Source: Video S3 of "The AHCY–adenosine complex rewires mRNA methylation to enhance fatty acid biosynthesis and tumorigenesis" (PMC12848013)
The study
The authors ask how adenosine (ADO) and the methionine-cycle enzyme AHCY, which binds it, relate to mRNA m6A methylation in human cell lines and tumours. One tool is a chemically induced proximity system: the plant molecule abscisic acid (ABA) makes two protein tags, ABI and PYL1, bind each other. It is used to bring adenosine deaminase (ADA), which converts adenosine to inosine, close to an adenosine-binding protein.

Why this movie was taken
It tests the proximity system with an established fluorescent adenosine sensor, GRABAdo1.0, instead of the authors' own AHCY-based sensor. Green is sensor fluorescence, designed to be brighter when the sensor binds adenosine. Live cells, probably HEK293T, were imaged by spinning-disk confocal. The labels ADO and ABA refer to the two added compounds; the methods give 100 µM ADO and 3 mM ABA for sensor imaging. Single panel; scale bar 20 µm. Exact fusion layout, frame interval and addition times are not given.

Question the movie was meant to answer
Does the sensor's green fluorescence change when ADO and ABA are added, and if so how, when and where?

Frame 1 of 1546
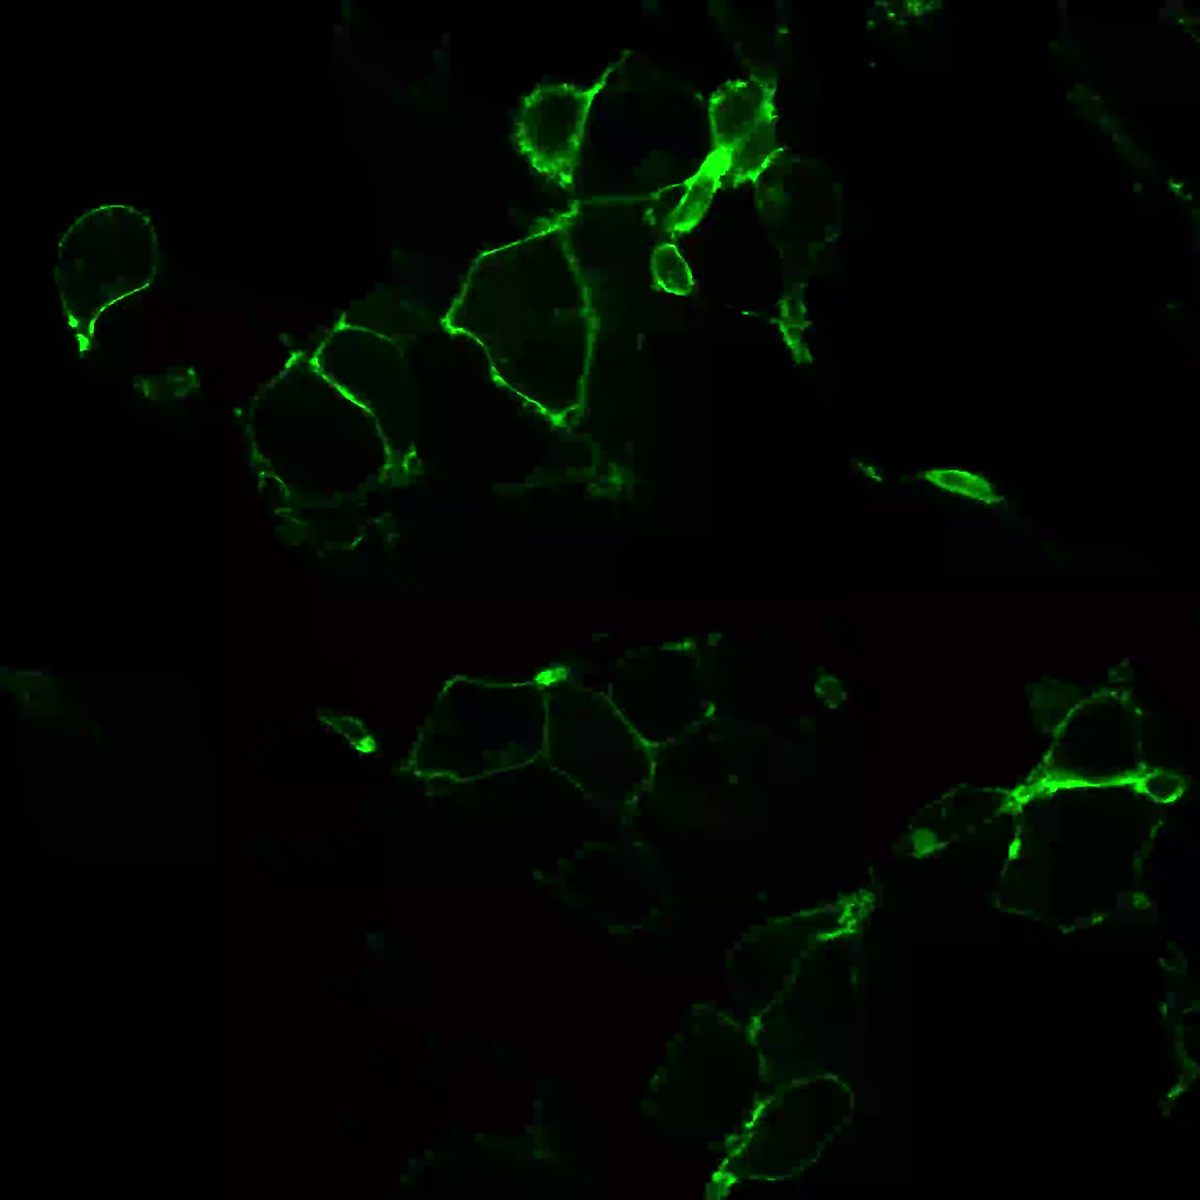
These cells carry GRABAdo1.0 on their surface. In other work this sensor was built from the human A2A adenosine receptor, a seven-helix membrane protein, with a circularly permuted GFP in an intracellular loop. Adenosine binds from the outside, the helices shift, and the GFP brightens, so the sensor mainly reports adenosine reaching the outer face of the membrane. The experiment should first load the receptor with ADO, then use ABA to clamp ABI to PYL1 and draw ADA to the sensor. If ADA meets adenosine there, it should deaminate it to inosine, which the receptor binds more weakly, and the signal should fall. Which partner carries which tag, and on which side of the membrane ADA sits, is not given.

The system is probably at rest, since no ADO or ABA label is shown. Sensor outlines the polygonal cells as thin rims around dark interiors, so most of it has reached the plasma membrane. Contacts between cells are often brighter, probably because two membranes lie together. Signal varies widely between cells, as expected from uneven expression, and some small, compact profiles are intense throughout. This dim rim is the baseline: unbound sensor fluorescence plus perhaps some adenosine the cells release themselves.

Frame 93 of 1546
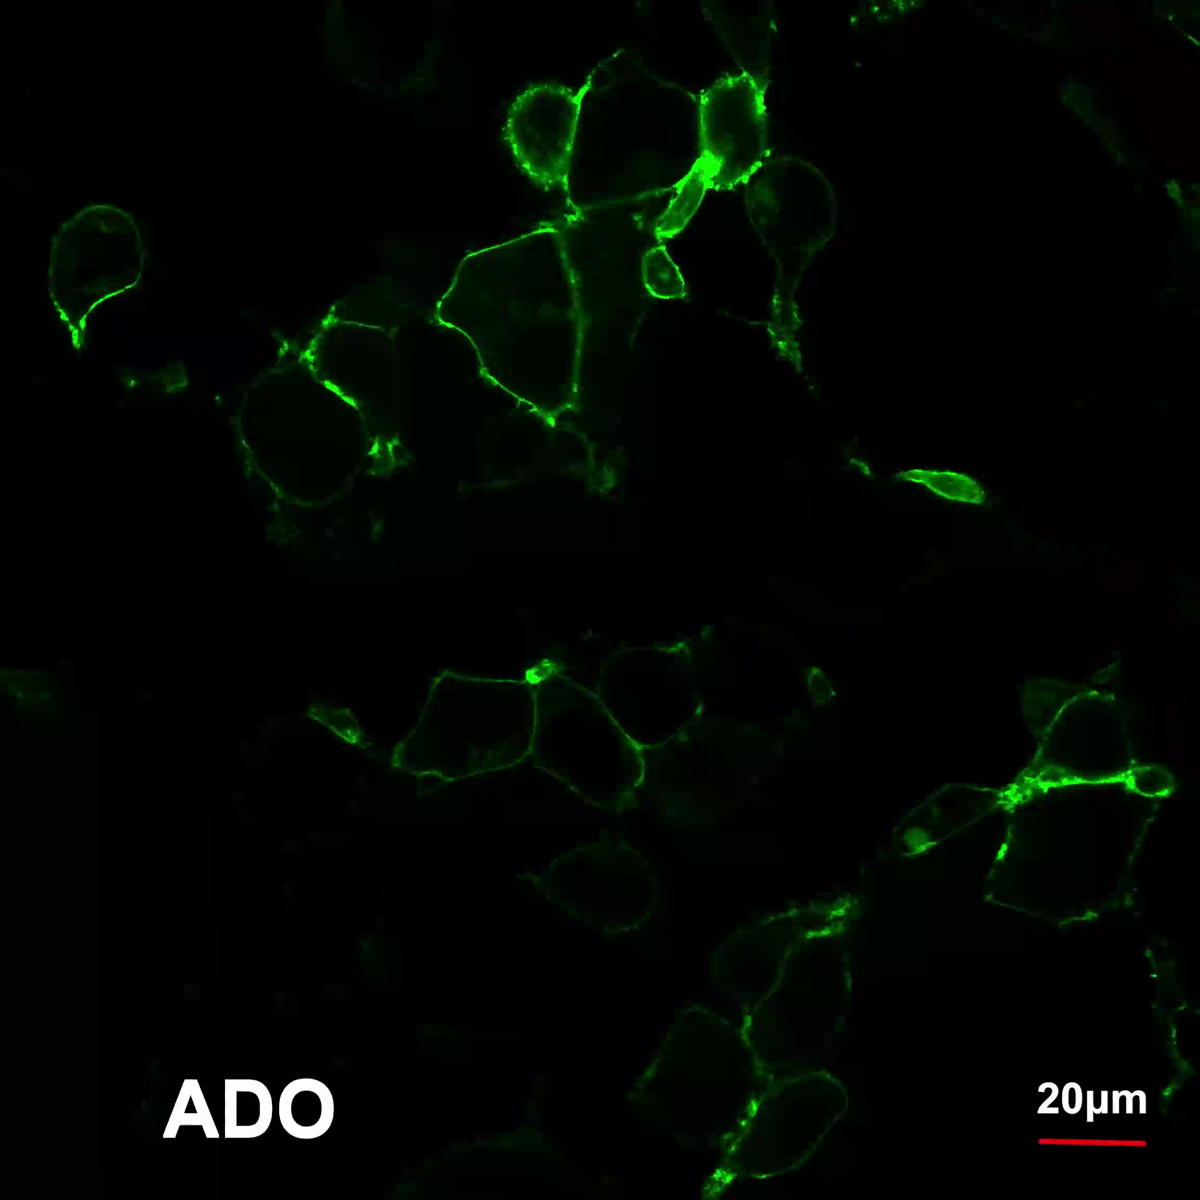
The cells have not visibly responded to adenosine yet, although the ADO label has just appeared. GRABAdo1.0 traces the same thin plasma-membrane rims and brighter contacts as before, with no brightening shared across the cells. A few faint cells show clearer outlines, but this began before the label while other cells stayed the same or dimmed slightly, so a small change of focus or image quality explains it better than ligand binding.

The steady rims mean the resting sensor is stable here, so a later rise common to many cells could be credited to ADO. In other work the sensor binds adenosine with an affinity of tens of nanomolar and responds in under a second. At the stated 100 µM, its binding sites should fill almost as soon as adenosine arrives. Any delay would therefore probably reflect mixing and diffusion through the medium, or a label that marks the addition only roughly, rather than slow binding.

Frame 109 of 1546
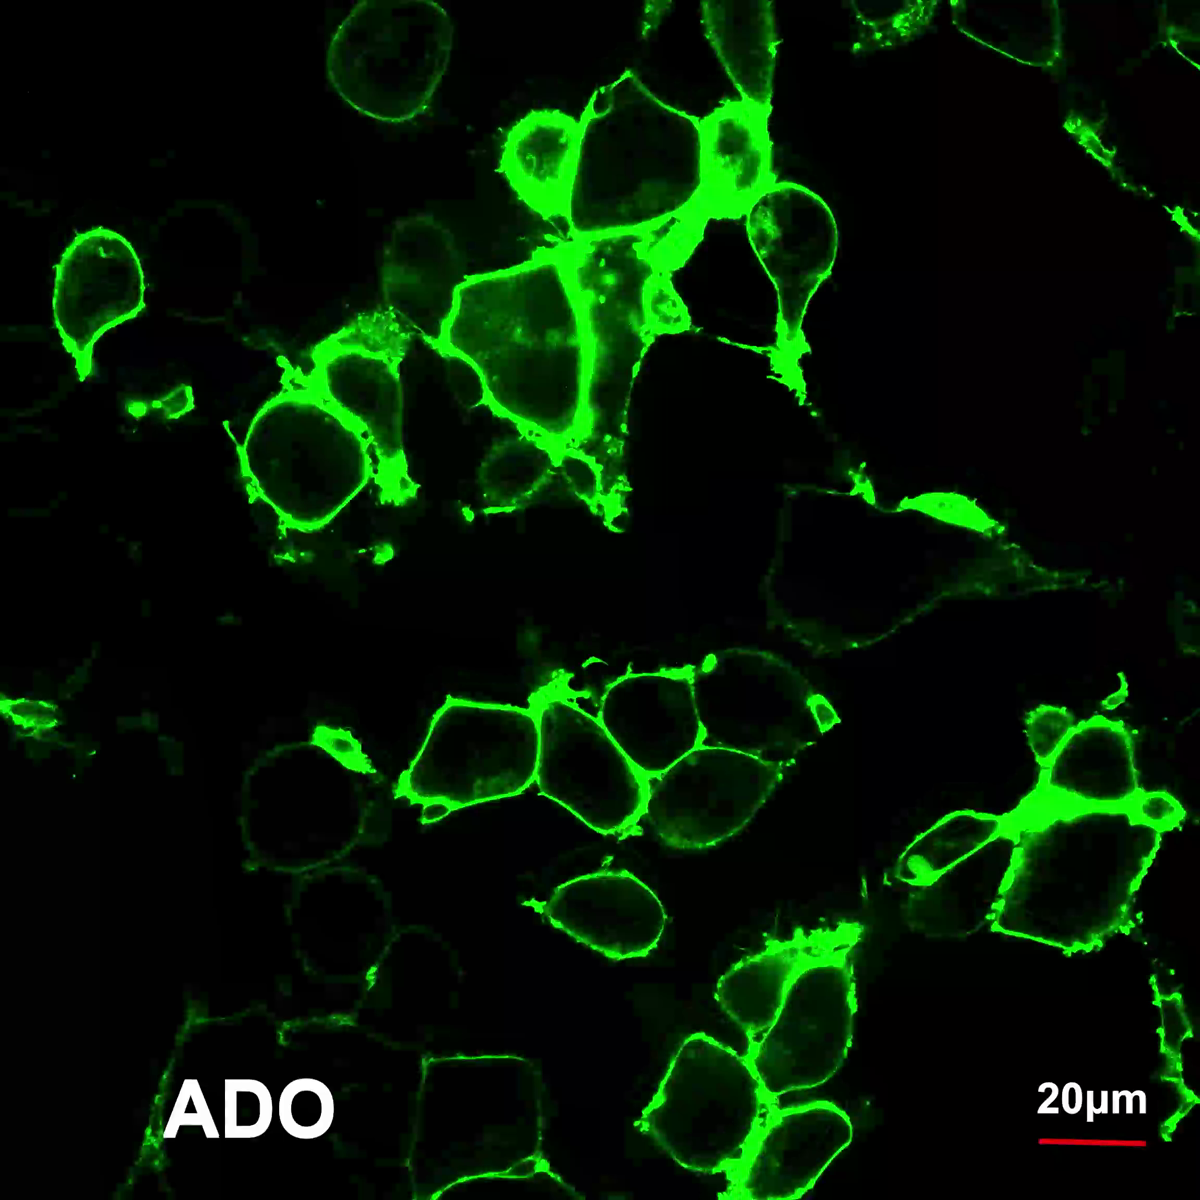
Adenosine has now reached the cells, and GRABAdo1.0 has switched to its bright, ligand-bound state across the whole population. Plasma-membrane rims and contacts brighten strongly in strong and weak expressors alike, and cells almost invisible at rest now show complete outlines, so they carried sensor all along. The field also jumps by about 4 µm, probably from the addition, but a focus change alone would hardly brighten cells of such different shapes together.

The rise falls between two successive acquired images, as expected if 100 µM adenosine fills the binding sites quickly; its true speed is hidden because each image is held for about 15 frames. Weak cells with almost no clipped signal appear several times brighter, although the display scaling is unknown. The brightest rims are clipped, so their thickening is not membrane growth. This is the first image after the rise, so it cannot yet show whether the signal holds.

The response is strongest at the surface, where the receptor meets external adenosine. Faint haze and spots inside some cells could be sensor in internal membranes or out-of-focus surface. No ABA label is present, so this is the loaded state against which recruited ADA can be tested.

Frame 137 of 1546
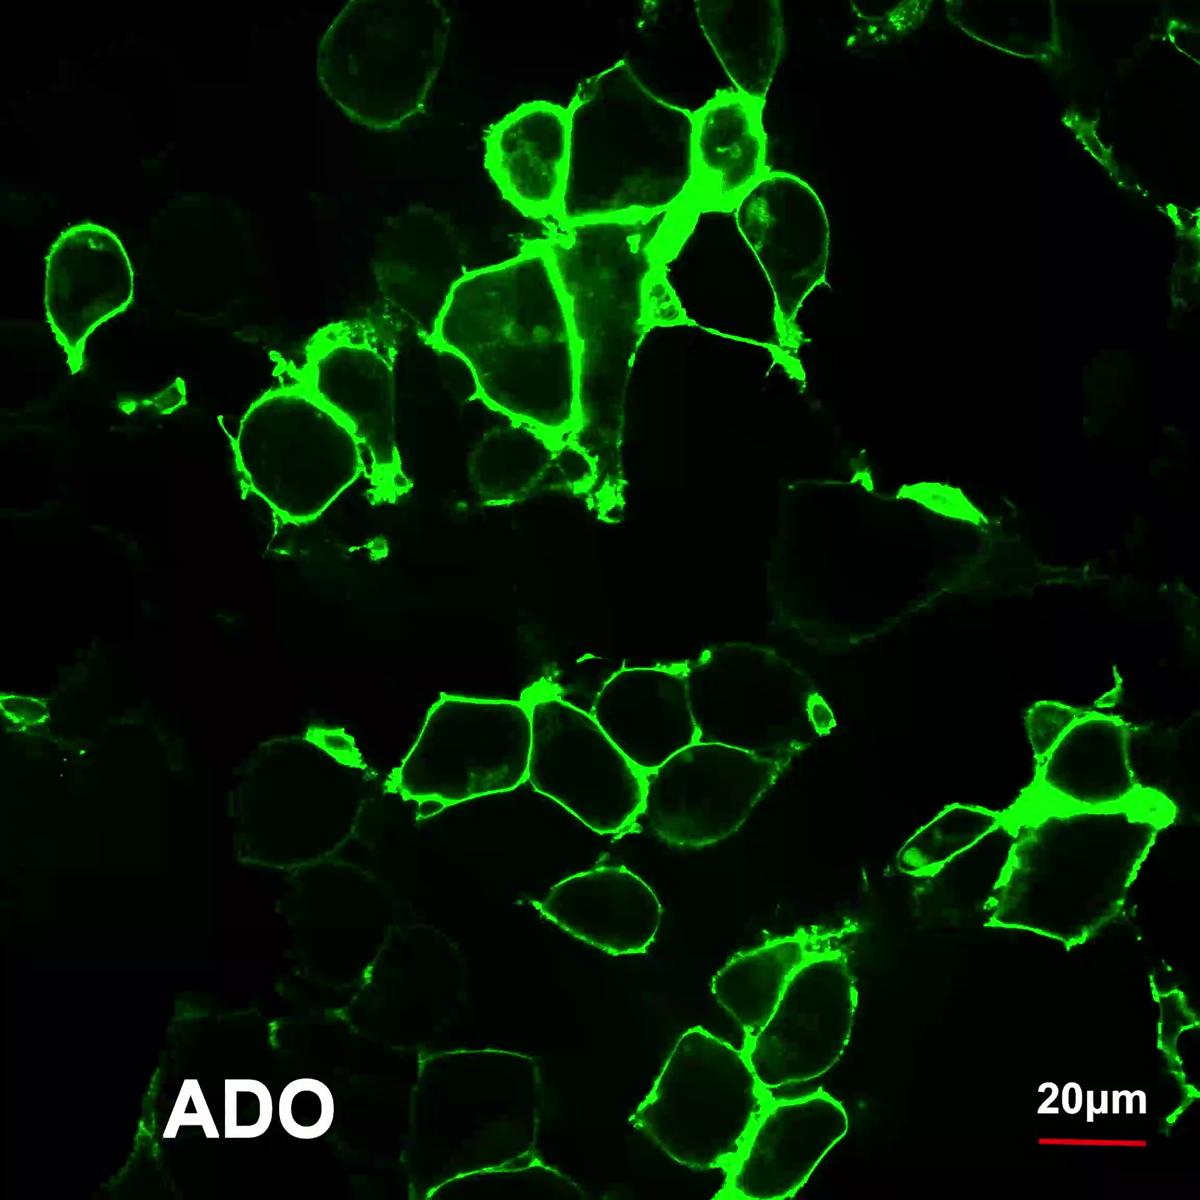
The cells remain adenosine-loaded, with no clear sign that GRABAdo1.0 is releasing its ligand. Rims and contacts stay far brighter than at rest, but fine surface fringes thin out, internal spots fade, and both strong and weak expressors dim, many by roughly a tenth. The cells also shift together and some outlines change, including the tapering cell beside the large cluster, so a different optical section probably explains much of the loss, with photobleaching a possible contributor.

Adenosine depletion is less likely. Cells can take it up through nucleoside transporters, but with an affinity of tens of nanomolar the sensor should stay nearly full until almost all of the 100 µM is gone. Nor do the surface rims give way to new internal spots, so there is no sign of the sensor being internalised.

The bright state is therefore not a flat plateau. Before ABA, this drift sets a baseline: a shared loss counts towards recruited ADA only if it is clearly faster and cells stay in focus.

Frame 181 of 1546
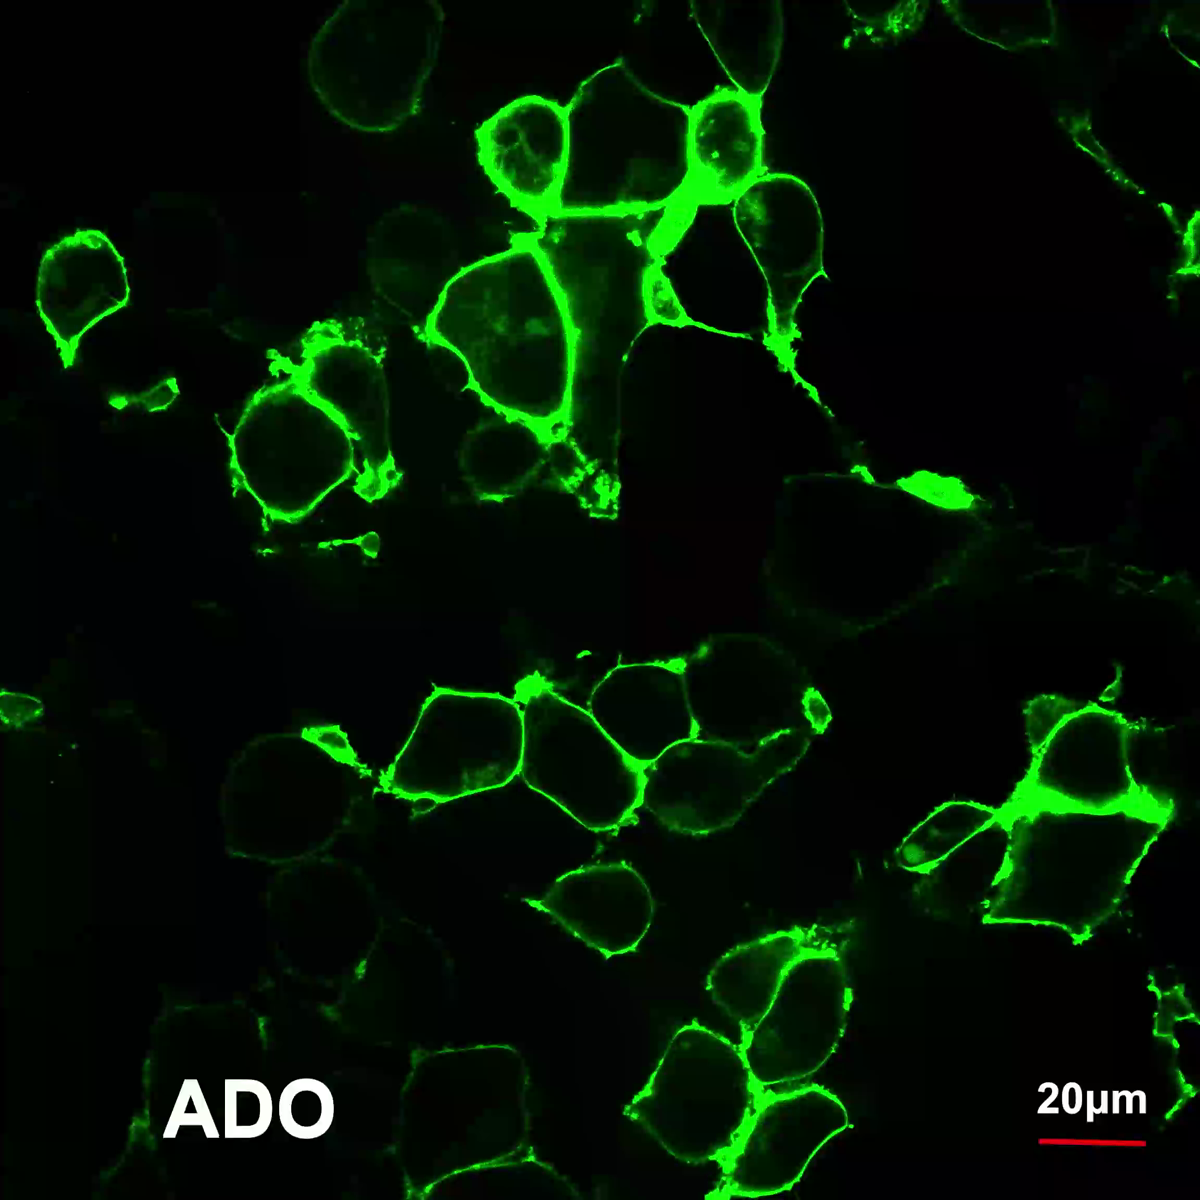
The sensor remains largely adenosine-bound: rims and contacts in strong expressors stay far above rest, with ABA still not labelled. The weakest outlines and the haze inside the elongated cell of the large cluster fade gradually rather than in a step, and some moderate rims thin slightly. Enzyme action is an unlikely cause. Even if some ADA works without ABA, it would have to remove nearly all the adenosine around the receptor before a sensor this tight emptied.

While those signals fade, a thin membrane process emerges between the cluster's tapering cell and the bright patch on its large, faint neighbour. Photobleaching alone cannot reveal a new structure, so this supports a slow change in the optical section, perhaps with bleaching added. The process could instead be extending, but it appears in pieces along the gap rather than growing from a tip. The isolated teardrop-shaped cell also becomes more angular, through either real reshaping or a different section. Bright internal patches persist in a few cells without a shared increase, so internalisation remains unsupported.

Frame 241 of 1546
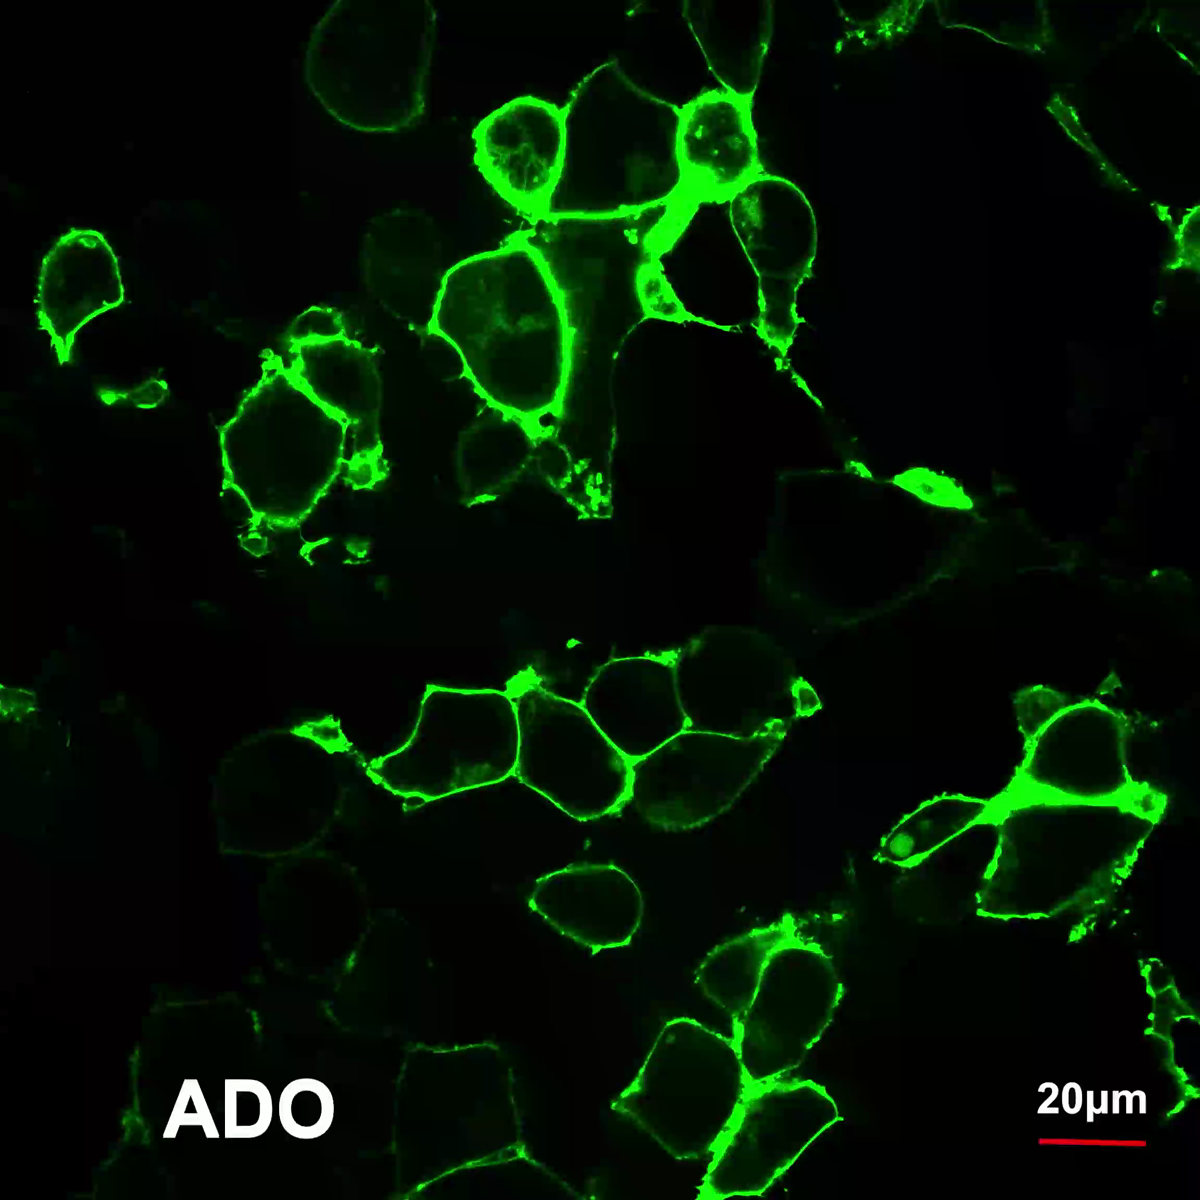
GRABAdo1.0 stays adenosine-loaded through this interval: strong rims and contacts hold far above rest, the weakest cells dim little further, and ABA is still not labelled. This near-steady signal argues against rapid adenosine clearance without recruited ADA, although clipped rims and a tight-binding sensor would hide partial depletion.

What changes is mostly where membrane lies. The isolated teardrop cell loses its pointed tail and becomes oval, the fringe above the left-hand pair resolves into a small rounded outline, and the stalked process beneath them separates into pieces. One cell of the right-hand cluster gains a ragged edge. Because these gradual changes differ between cells, protrusion remodelling probably adds to the drifting optical section. Adenosine signalling could contribute, but nothing here tests it.

The process beyond the tapering cell now has a gap, which weakens the idea that it was extending. A round internal spot sharpens in one elongated cell, too isolated to suggest sensor internalisation across the population.

